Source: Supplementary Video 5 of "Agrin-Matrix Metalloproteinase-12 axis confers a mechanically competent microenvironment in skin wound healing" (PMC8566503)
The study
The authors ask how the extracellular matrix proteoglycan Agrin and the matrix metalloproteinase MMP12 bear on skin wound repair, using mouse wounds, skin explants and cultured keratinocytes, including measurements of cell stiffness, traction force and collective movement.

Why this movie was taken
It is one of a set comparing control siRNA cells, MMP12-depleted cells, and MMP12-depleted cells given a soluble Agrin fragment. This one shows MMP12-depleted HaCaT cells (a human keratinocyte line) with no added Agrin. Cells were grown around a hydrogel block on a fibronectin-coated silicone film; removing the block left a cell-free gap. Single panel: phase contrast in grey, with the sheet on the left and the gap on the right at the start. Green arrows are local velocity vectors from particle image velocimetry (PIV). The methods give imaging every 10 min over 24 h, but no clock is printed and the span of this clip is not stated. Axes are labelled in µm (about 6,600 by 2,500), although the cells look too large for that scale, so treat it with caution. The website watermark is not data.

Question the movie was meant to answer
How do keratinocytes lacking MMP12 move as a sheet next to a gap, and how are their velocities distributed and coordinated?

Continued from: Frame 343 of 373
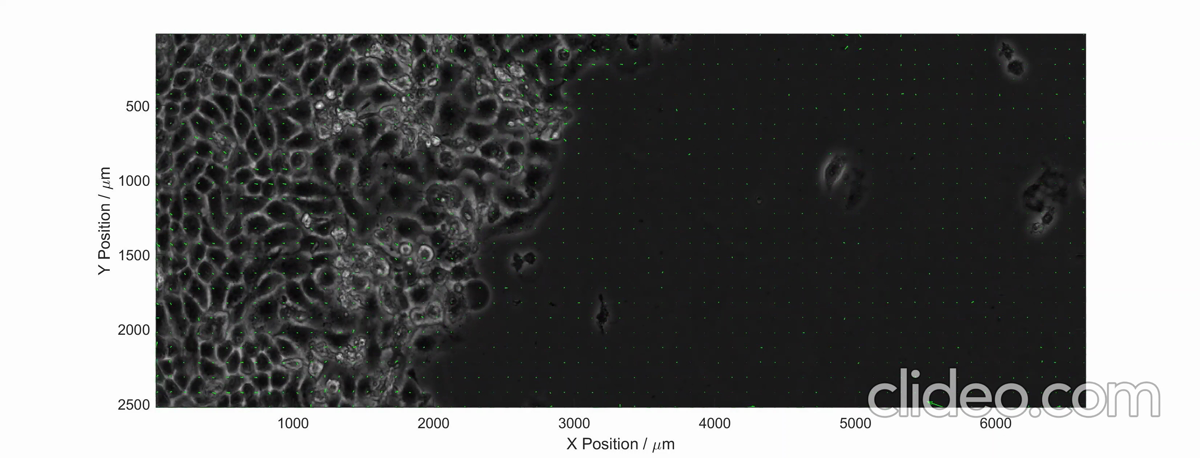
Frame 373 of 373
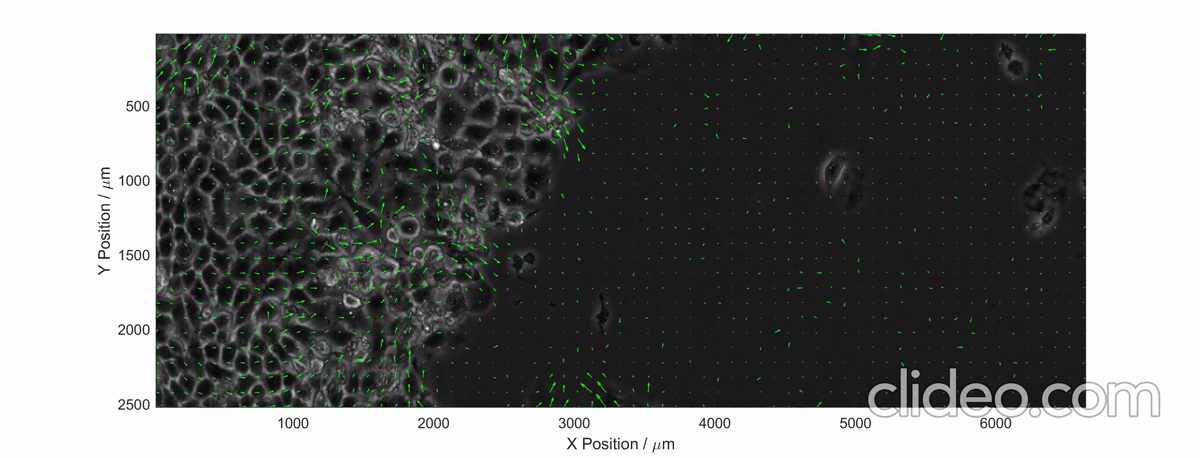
The MMP12-depleted sheet relays a push as far as its mid-margin, but only briefly and through failing cells. A band above and through the lower dying cluster aligns toward the gap right up to the margin, where earlier pushes faded inside the layer. The movement is small, about a tenth of a cell width, and the band soon weakens and fans out with little ground gained, so it was probably a shove on poorly gripping cells and remains, not sustained traction.

At the mid-margin, the flattened border cell with a long, smooth edge pulls in and becomes bright, rounded, then rough. The spreading capacity noted there was therefore short-lived. The balloon-like bleb at the lower border persists. Two more interior cells round into clear rings, with mitosis or early death both possible, and the rear ends as tighter, rounder cobblestone. The flat film at the upper corner remains spread, and at the very end another cell or front begins to enter the gap from the field's lower edge, so ground is being taken mainly from outside the view.

Across the movie, depleted cells moved, divided and aligned in patches, yet most of the visible border did not become a durable advancing front. Poor border grip and widespread death both fit; attributing either to MMP12 loss needs the control, and rescue by Agrin needs its own movie.

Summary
HaCaT keratinocytes move as a sheet when border cells grip and pull while junctions pass tension to their followers. Here, MMP12-depleted cells kept moving and dividing, but most of their border barely advanced: it crept out about one to two cell widths by frame 157, then stalled. No clock is printed, so times are frame numbers. At frame 1, elongated cells swirled in patches. By frame 157, the interior was polygonal cobblestone, and repeated gapward pushes from the rear usually turned aside or faded before the margin. Many cells had rounded by frame 229; some divided, including on the border, while others blebbed and fragmented. Deaths clustered in the front half by frame 283, without an obvious bare hole opening. The one clear exception to the stall began at about frame 223, when a thin, flat film of cells entered the gap from outside the field beside the upper corner. It ran several cell widths out by frame 247 and filled in slowly afterwards. By frame 373, the rear was densely packed, and a brief gapward band had reached the mid-margin through dying cells. Rear inflow, division and poor outward spreading probably together caused the crowding.

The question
The movie answers this partly. MMP12-depleted cells move unevenly: neighbours align in temporary patches, but direction varies across the sheet, including flow along or away from the border (frames 1, 229–241). Rear cells travel several times farther between stills than cells near the front (frames 133–199), so pushes seldom reach the edge. The upper rear itself then slows, from about 3 to 1 or less in the same units between frames 193 and 283. Alignment can be strong without advance, as along the upper border (283–313), and gapward flow reaches the mid-margin only briefly (361–373). Absolute speeds cannot be read, because the arrows have no key and seem rescaled between frames; early stills may also be unevenly spaced, and debris distorts the vectors. In the study's control movie, the sheet instead moves with broad gapward alignment and crosses almost the whole field, so the stall here is not what control cells do. Granular patches also appear in that dense control sheet, so death is not unique to depletion. In the clip with added Agrin, the main edge also gains little while cells stream in along one side. One field per condition cannot show that MMP12 loss causes the pattern.

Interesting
Deaths cluster near existing remains, where inward and outward flows meet (frames 211–343). Compression or local damage could kill these cells, or dying neighbours could draw flow in. In other epithelia, crowding makes energy-poor cells shrink with brightened junctions before they are extruded and die [PMC12571905]; here cells also fragment in place. Clustering is fairly certain; its cause is not. Caspase and membrane-integrity reporters, with density varied in control and depleted sheets, would test this.

Rear cells become small and tightly packed while many front cells stay larger (frames 157–373). Front cells may resist a push from behind, like a traffic jam. Compaction is clear, the mechanism moderately likely. Traction and monolayer stress maps, plus blocked proliferation, would separate inflow from division.

A flat film spreads past the upper corner while the visible border stalls (frames 223–373). It comes in from outside the field, so a neighbouring part of the sheet advances better; its cells may retain MMP12, grip better or simply be less crowded. Its entry from outside is clear; why it spreads is not. A wider field, single-cell tracking and MMP12 staining afterward would distinguish these.

